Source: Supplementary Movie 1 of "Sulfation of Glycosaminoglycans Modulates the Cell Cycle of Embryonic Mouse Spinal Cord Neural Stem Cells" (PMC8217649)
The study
The authors culture neural stem and progenitor cells from embryonic day 15.5 mouse spinal cord with the growth factor EGF or FGF2, with or without sodium chlorate, which blocks sulfation of glycosaminoglycans. They follow single cells by time-lapse microscopy to test what sulfation does in these cells.

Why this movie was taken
It is the untreated control with EGF (20 ng/ml), one of four conditions filmed. Wild-type cells from dissociated neurospheres were plated on poly-D-lysine and laminin-1. Single panel, phase contrast, no fluorescent marker. Images were taken every 5 min for at least 90 h at 37°C and 6% CO2; the file has fewer distinct frames than that would give, so the real time per movie frame is unsure. No clock or scale bar is visible. The authors recognised dying cells as bodies that shrink and eventually disappear.

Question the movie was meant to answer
How do untreated progenitors in EGF behave over the culture period, in division, death and cell density?

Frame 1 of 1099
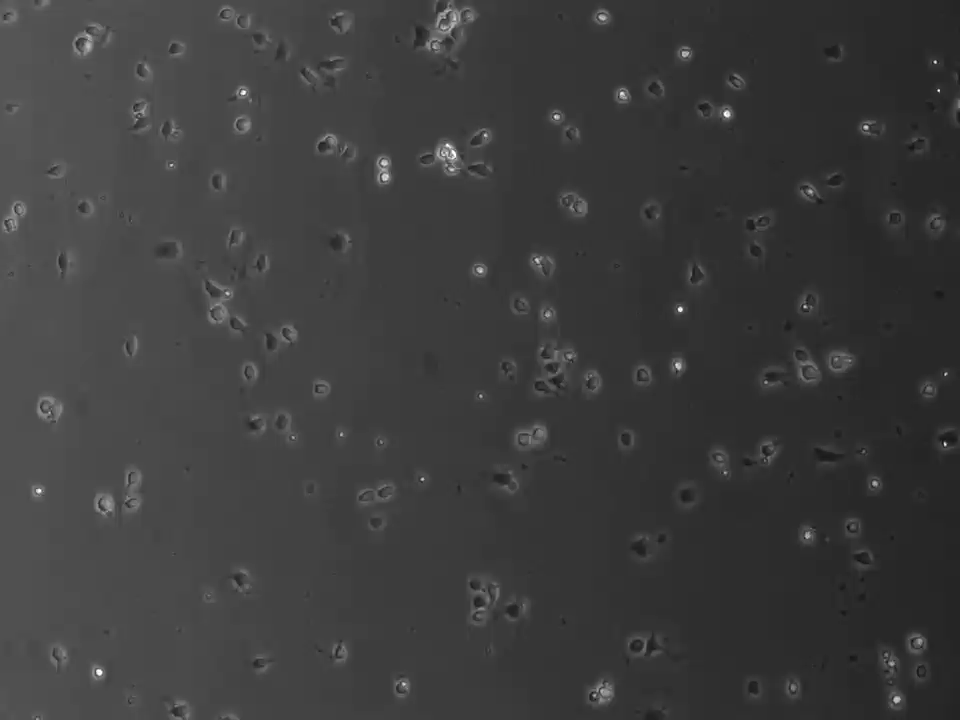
These are neural stem and progenitor cells from embryonic mouse spinal cord, separated from their neurospheres and settling as single cells on laminin-1, which cells of this type typically grip through integrins. EGF in the medium activates the EGF receptor, and in such cultures the downstream kinase signalling keeps progenitors cycling and supports survival. The cells also carry proteoglycans whose sulfated sugar chains, heparan and chondroitin sulfates, can bind growth factors and matrix. FGF2 is known to need heparan sulfate for strong receptor signalling, while EGF itself depends on it much less. Chlorate is absent here, so sulfation is intact, and this culture sets the baseline for division, death and density.

At the start the population is sparse, with most cells alone, in pairs or in small clumps and wide stretches of laminin unoccupied. Attachment is under way but uneven: some cells have flattened into phase-dark, angular or spindle shapes with short processes, while others remain round with bright halos, so they are weakly spread. A round bright cell could be newly settled, in mitosis or dying, and a pair could be sisters or cells never fully dissociated; one frame cannot decide. The smallest, very bright bodies are probably cells killed or damaged during dissociation.

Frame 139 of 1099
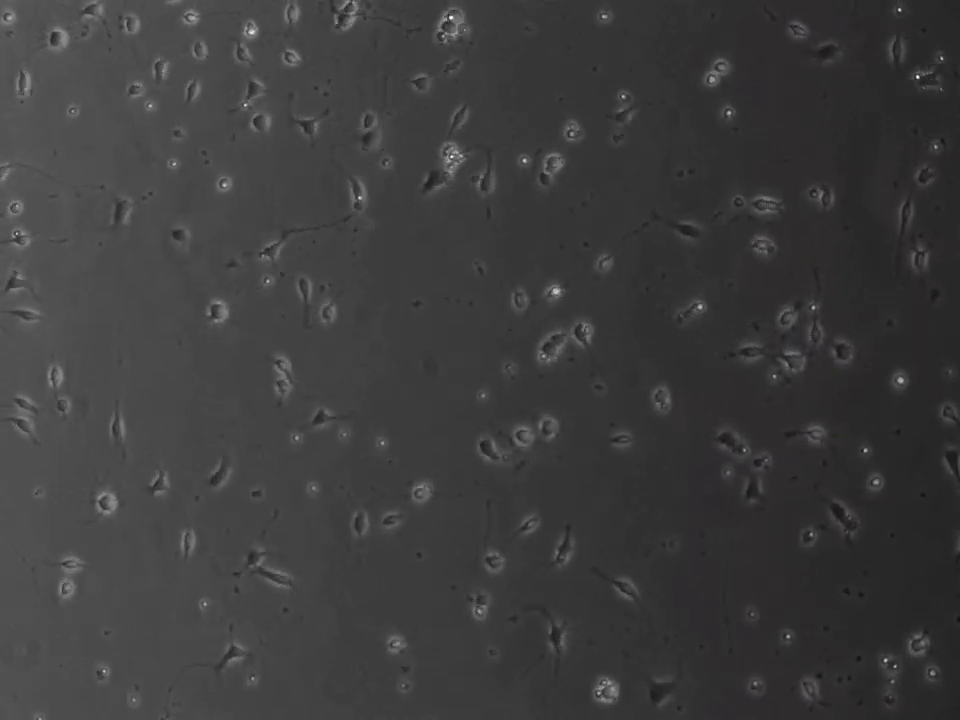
The progenitors are turning from weakly attached, compact cells into polarized, migrating ones. Many now have spindle-shaped bodies with one or two long thin processes, some several cell lengths long, which were rare at the start. Processes appear first on a few cells, then on more, and they retract and reorient as cells move. This probably reflects integrin grip on laminin coupled to actin protrusion and microtubule extension, with EGF receptor signalling promoting motility. The shape fits a radial-glia-like progenitor and need not mean neuronal differentiation.

Several loose groups have opened up as their members crawled apart, so adhesion to laminin seems to outcompete cell-cell contact there, although a few compact clumps persist.

Density has not clearly risen, so division has not yet outpaced loss; I cannot confirm individual mitoses at this sampling. Several of the smallest bright bodies stayed fixed in place without processes, supporting the earlier reading of dead cells or remnants.

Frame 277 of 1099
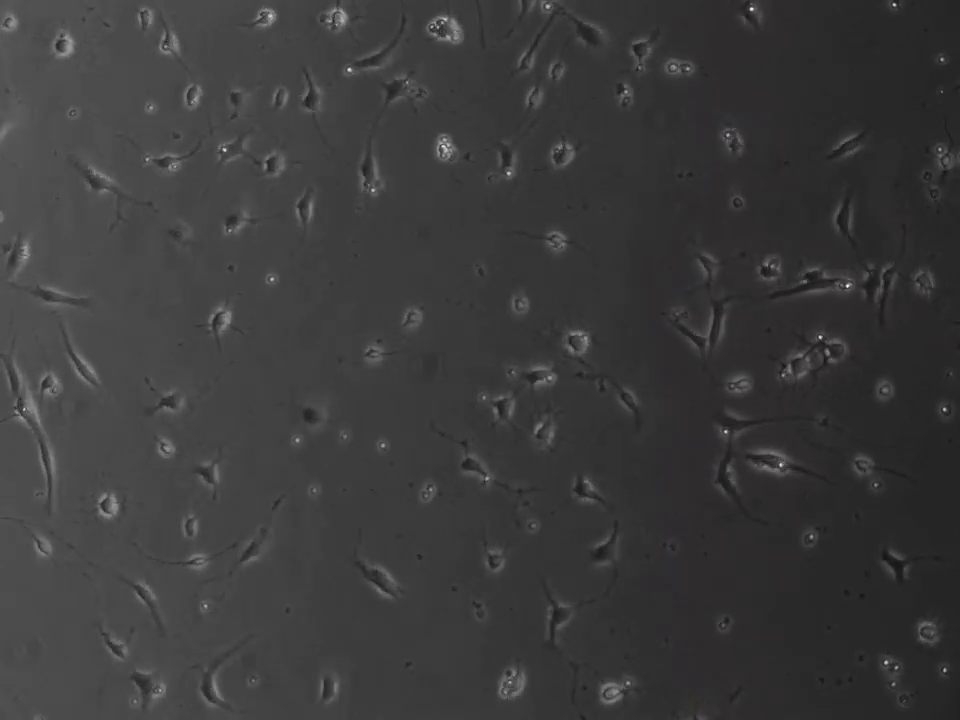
The progenitors have moved from attaching to growing and roaming. Many are now visibly larger, with long, thick spindle or three-armed bodies, as along the left edge and in the right half. The likely basis is cell growth plus firmer laminin adhesion, with EGF receptor signalling driving biosynthesis and actin remodelling; enlargement would also fit progress through the cell cycle, but spreading alone could explain part of it.

Contacts are mostly brief: elongated cells in the right half touch end to end or lie side by side, then separate and regroup within the interval. This suggests weak cell-cell adhesion. A few compact clumps persist, including one on the right that keeps its place while neighbours pass.

One cell near that clump has probably died: it withdrew its process and became a small, very bright sphere that never respread, and passing cells then pushed it along. Rounding and brightening before death is known for such spinal cord progenitors (PMC6078350). Some other small bright bodies have vanished, consistent with dead cells breaking up or detaching, while others remain fixed. Density is still not clearly higher, and parallel pairs could be sisters or chance encounters, so division remains unproven.

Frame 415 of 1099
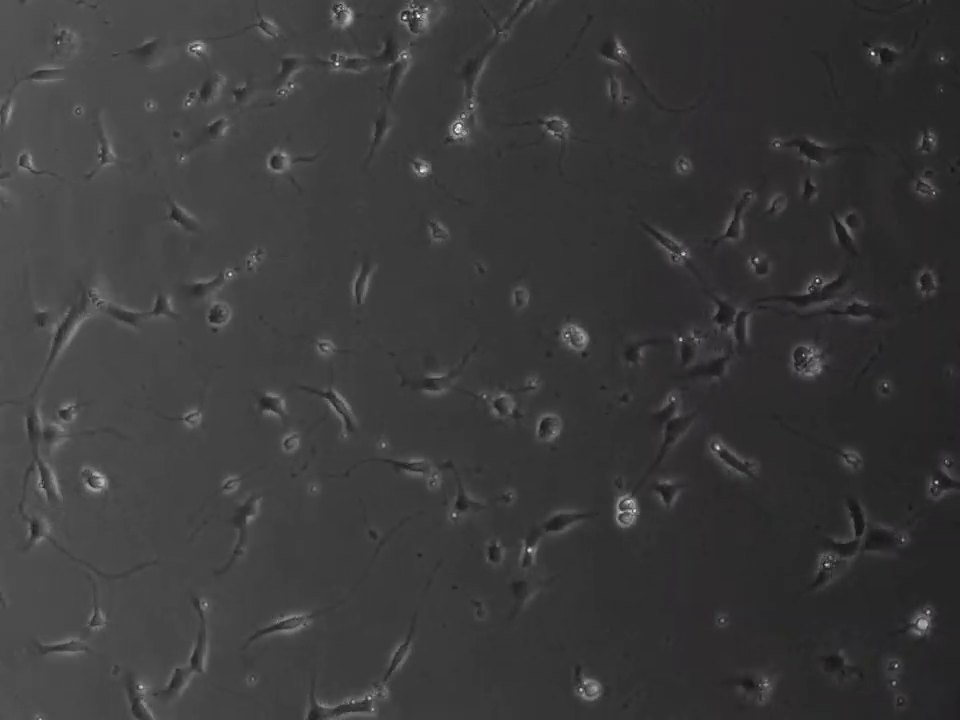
The progenitors have begun to divide, and several divisions can be followed from mother to daughters. On the right, soon after the interval began, a spindle cell rounded, split into two bright halves and left two spread cells. Later, in open space below and right of the centre, a bipolar cell shortened, became a doublet and pulled apart into two spindle cells that stayed joined by a thin strand before crawling away separately. At least seven such sequences occur. Just right of centre, another spindle cell has just rounded up and now forms two equal, tightly apposed halves, so it is in cytokinesis: it loosens from laminin and an actomyosin ring pinches it in two. EGF receptor signalling is the likely drive into the cycle.

The large spindle cells keep migrating, and on the right they join end to end into branching chains that break and re-form with new partners, supporting weak, reversible adhesion. Density across the field has risen slightly, as the births predict.

Motility divides the population: a small cell on the right with a thin process barely moves while larger neighbours pass, perhaps quiescent or differentiating. The persistent right-hand clump has contracted from a lobed, elongated group into a granular bright ball, through either compaction or death.

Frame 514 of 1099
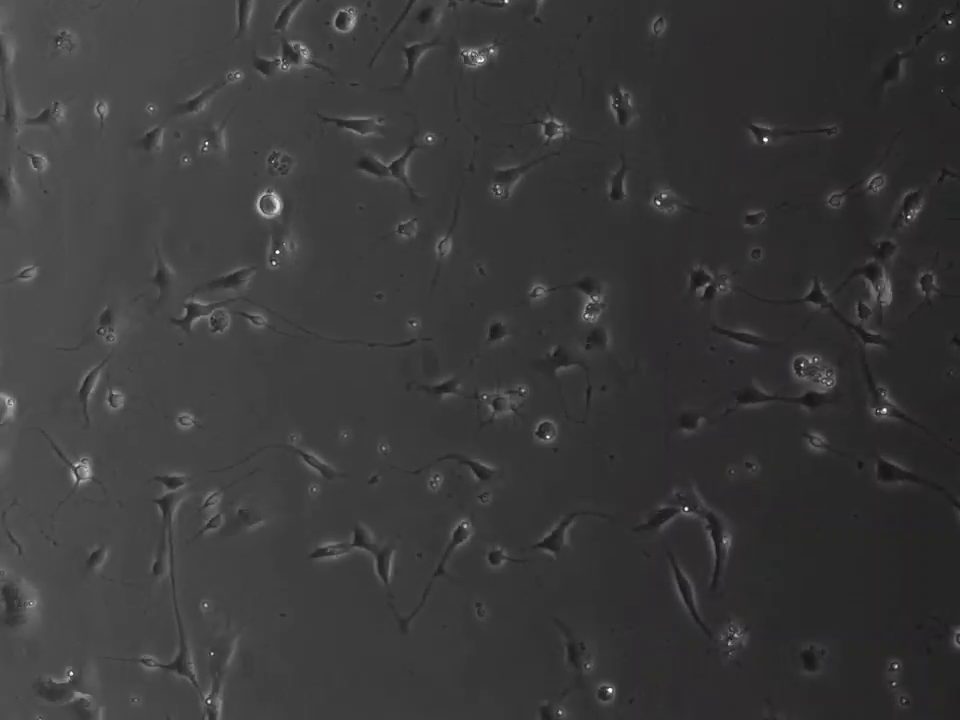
The progenitors are cycling while they roam, and mothers can be followed into daughters. The doublet right of centre respread within a few frames into two cells that stayed beside their neighbours. Near the culture's centre, a bipolar cell rounded, pinched and separated into two spread cells that moved apart, the order expected for mitotic rounding, cleavage and re-adhesion to laminin. In the upper left, a large, smooth, round cell has just formed from a spread cell, probably entering mitosis.

Density has hardly changed over this interval despite these births, so loss or movement out of the field probably offsets them. The persistent right-hand clump has loosened into refractile beads, which favours death over compaction.

Motility still separates two populations: spindle cells re-form their chains with new partners, while a few small cells with fine radiating processes hardly move. On the left, a long-fixed bright round cell has put out several thin branches of its own, which lengthen and shift around its body. It is therefore alive and perhaps differentiating, so immobility and brightness alone do not prove death.

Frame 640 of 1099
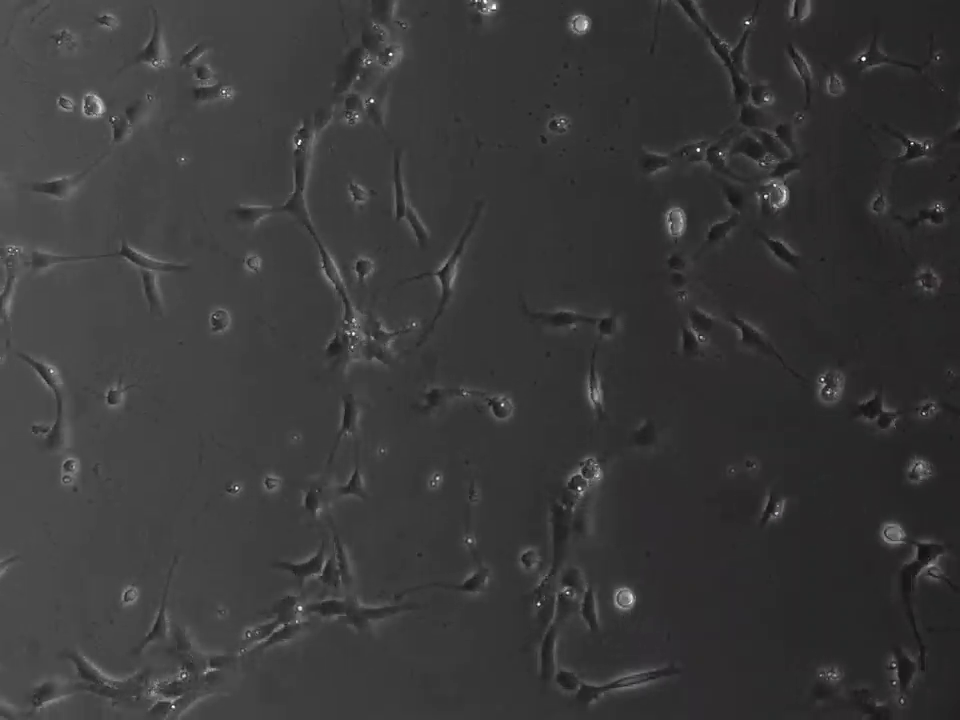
The progenitors are organising into collective streams while they continue to cycle. Small, changing groups have given way to long multicellular chains along the lower left, down the left-centre and in the upper right. Cells still exchange places within them, so the contacts are probably adhesive but reversible, with neighbours guiding each other's movement. This qualifies my earlier emphasis on brief contacts.

Division is frequent. The large round cell in the upper left elongated, pinched and became two spread cells that regripped laminin, and dozens of other cells round, split and respread across the field. Several large, smooth, bright round or oval cells now stand beside chains and alone, probably in mitosis. EGF-driven cycling would explain this, and density has risen by roughly a fifth over the interval, so births now exceed losses.

Death continues alongside. The persistent right-hand clump has shrunk to a small beaded body, meeting the authors' shrinkage criterion though not yet disappearance. The branched cell on the left lost its processes, rounded up and broke into two small bare bodies beside fragments of its branches, so a cell that was clearly alive has died.

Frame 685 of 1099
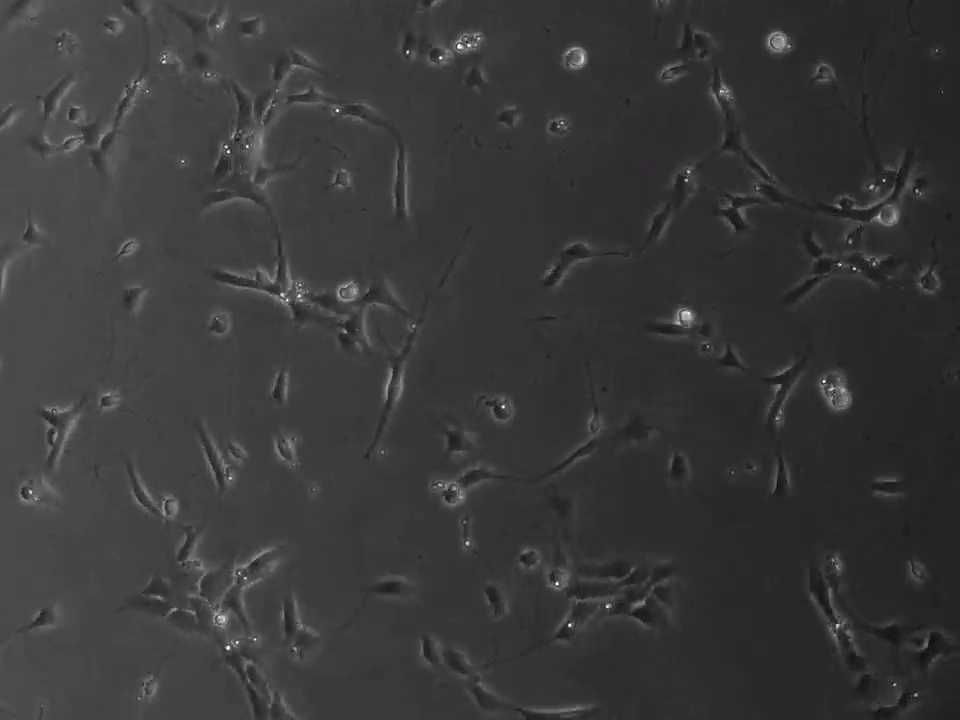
The progenitors keep dividing, and their chains prove to be temporary alliances rather than settled streams, which qualifies my last note. The lower-left and lower-centre chains linked into one branching network, then broke into separate clusters; the left-centre chain dispersed and regrouped with different geometry. Such rapid turnover fits reversible cell-cell adhesion competing with traction on laminin.

Mitosis is brief. The oval cell beside the right-hand network, with a dark central bar that may be its metaphase plate, and the round cell low in the centre each split and gave way to spread daughters. Two spindle cells also migrated through the right half trailing long processes, and several new smooth round cells now sit on chains there, probably in mitosis.

Density continues to rise, so births outpace loss. The right-hand beaded body persists and looks larger only because a spindle cell reached it and rounded up against it; the dead remnant itself did not recover. A finely branched cell near the right edge remains in place, perhaps quiescent or differentiating.

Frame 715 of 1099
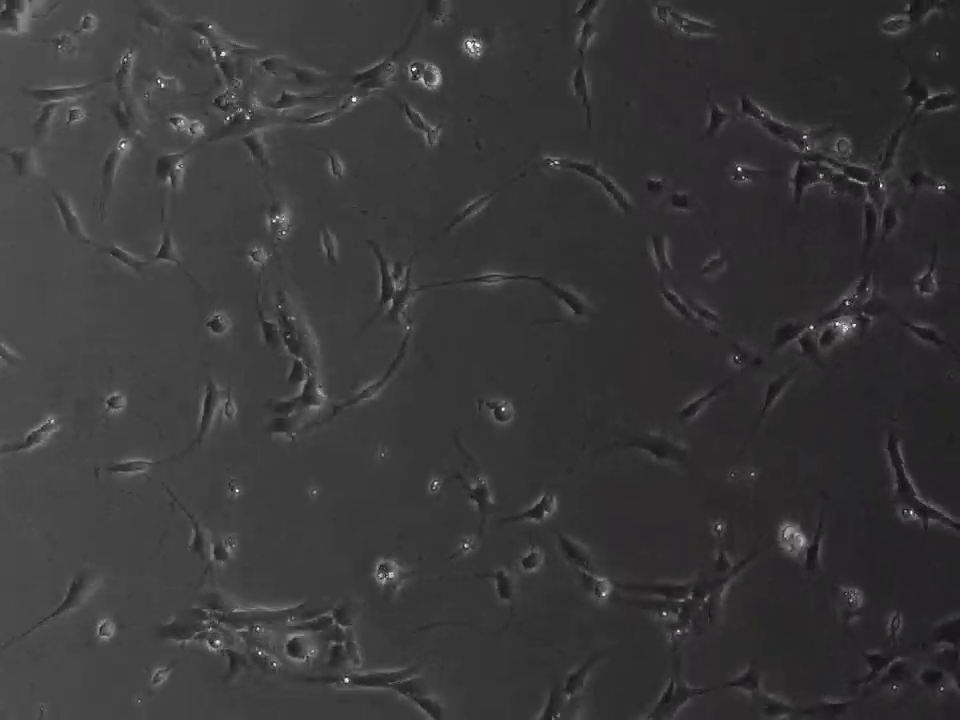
The progenitors are still dividing, and a lone migrating cell left of the culture's centre shows how one keeps its polarity. Its long spindle shortened into a bright doublet of two equal rounded halves where its cell body had been, as expected at cytokinesis. A thin process still ran from the doublet toward the old leading end and stayed anchored there, as radial glia are known to keep a process through mitosis. The daughters regripped laminin within a few frames and joined the neighbouring cluster, and the process, still attached to one of its cells, thickened, so one daughter probably inherited it.

That cluster compacted and then stretched into a column, while chains in the upper left, lower left and right rejoined in new arrangements, supporting reversible adhesion.

Dead remnants are not always stationary. The right-hand beaded body now sits among chain cells, and another beaded mass below centre shifted with an elongated cell, so living cells probably drag or engulf debris. Movement alone therefore does not prove viability. Density has risen again across the field, by roughly a tenth.

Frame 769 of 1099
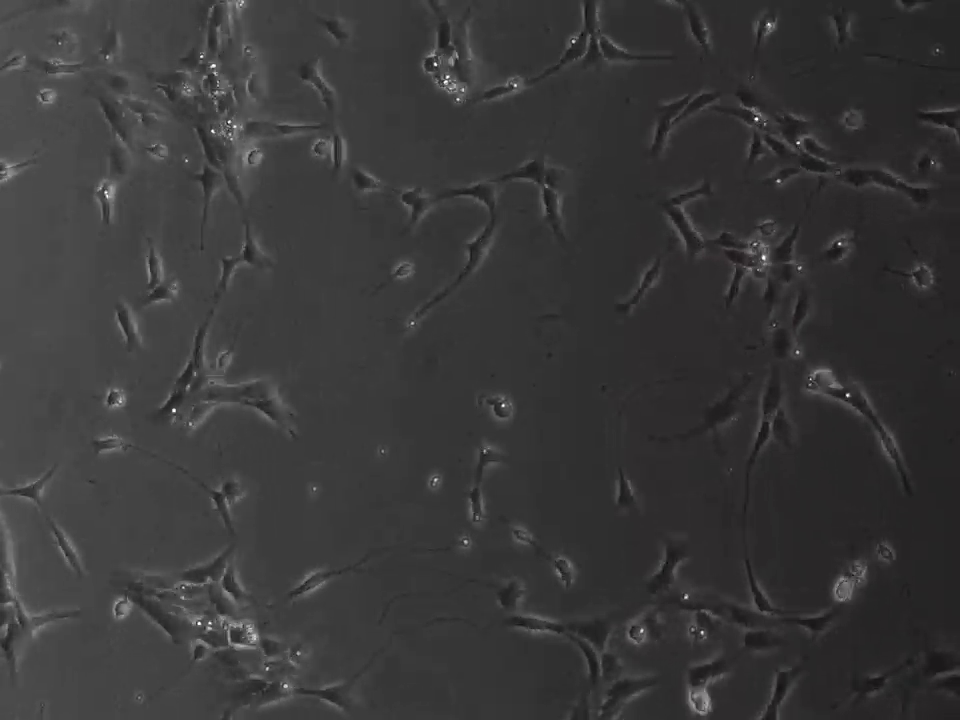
The progenitors have produced the cleanest division so far, and it comes from a nearly stationary cell. Below the culture's centre, a process-bearing cell that had kept its place rounded into a bright doublet, and two spread cells now lie end to end there, as expected for daughters that regripped laminin. Low motility therefore does not by itself mean quiescence or differentiation, which qualifies my earlier reading of such cells. In the lower left, two neighbouring cells formed doublets at almost the same time, and spread cells soon replaced both. They could be sisters with similar cycle timing, but I cannot trace their parentage.

The chains again joined across long distances and then broke into arcs and clusters, so traction still pulls apart reversible contacts. Beaded remnants left of centre moved with a spindle cell into the upper-left cluster, supporting transport of debris by living cells. Despite these births, density still shows no clear further rise, so loss or emigration probably offsets them.

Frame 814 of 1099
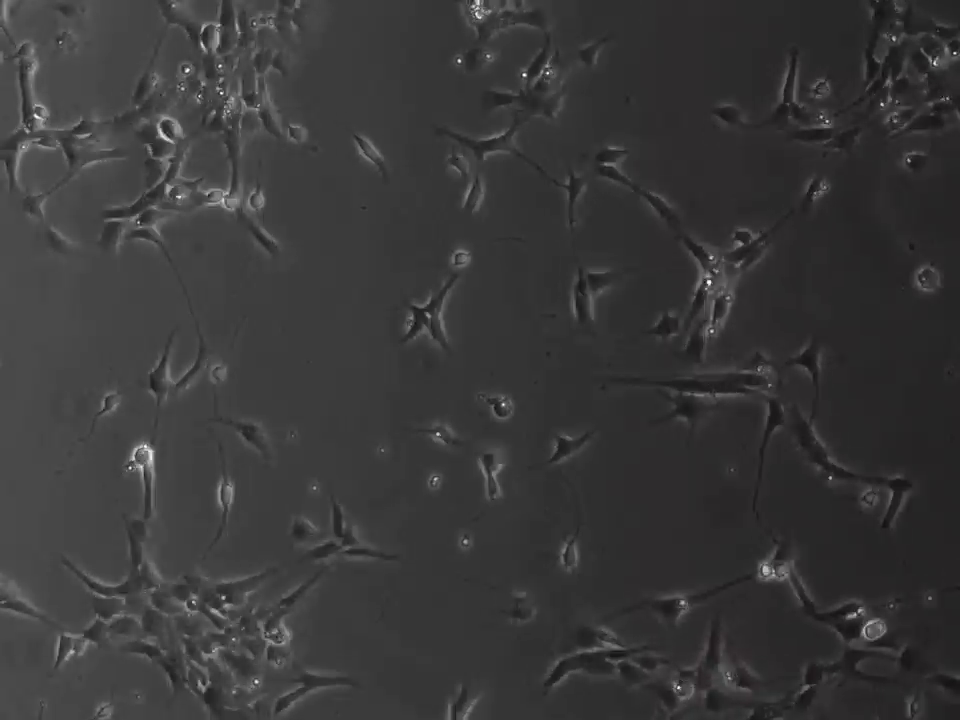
The progenitors are now giving direct evidence for sister pairs. In the open space left of the culture's centre, a lone, large rounded cell became two slender cells lying side by side, which then slid apart end to end, still linked by a thin strand. A migrating cell above the lower-left cluster also rounded, and a spindle pair then took its place. Two doublets in the lower half likewise became parallel pairs. Some of the pairs I left undecided earlier were therefore probably sisters still touching as they regripped laminin.

The lower-left cluster packed into a cobblestone-like patch, then loosened and sent spindle cells outward. Density has risen by about a tenth over the whole field, so births exceed losses, though immigration could contribute.

The finely branched cell near the right edge has lost its processes, which broke up and left fragments behind, while its body blebbed and then became a smooth sphere. The branched left-hand cell died after a similar sequence, so this cell is probably dying, although it has not yet clearly shrunk. In contrast, a small stationary cell on the left has extended a thin process, so it is alive and possibly differentiating.

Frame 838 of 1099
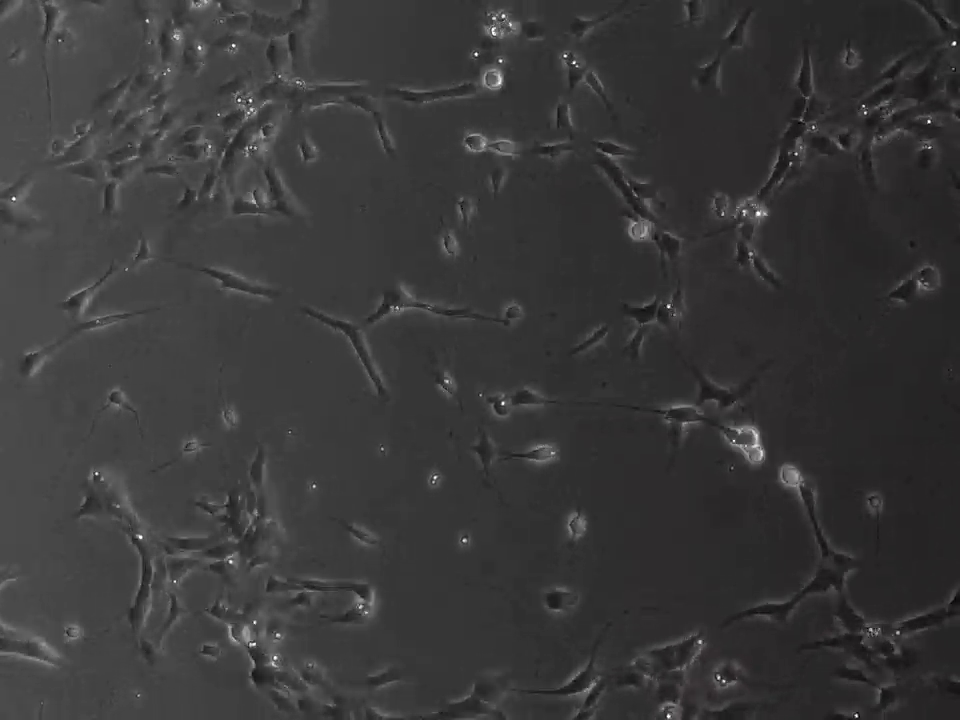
The progenitors are redistributing as fast as they divide. Below the right-hand bundle, a branched cell rounded up, brightened and was soon replaced by spread cells, consistent with another brief mitosis. Several bright round cells now sit on chains, including a doublet that is probably in cytokinesis.

Right-hand cells first linked into a long curved chain, which now has a gap between that doublet and another rounded cell. Rounding cells loosen their grip on laminin and may leave weak links, though ordinary traction could also break the chain.

The lower-left patch has scattered into smaller groups, while the upper-left cells packed into an aligned sheet and then sent a chain outward. Local crowding therefore reflects migration as well as birth. Over the whole field, density is still edging upward, so the scattering has not cancelled net growth.

The small stationary cell on the left now bears two fine processes, supporting viability. The rounded cell near the right edge persists without clear shrinkage, so its death remains unproven.

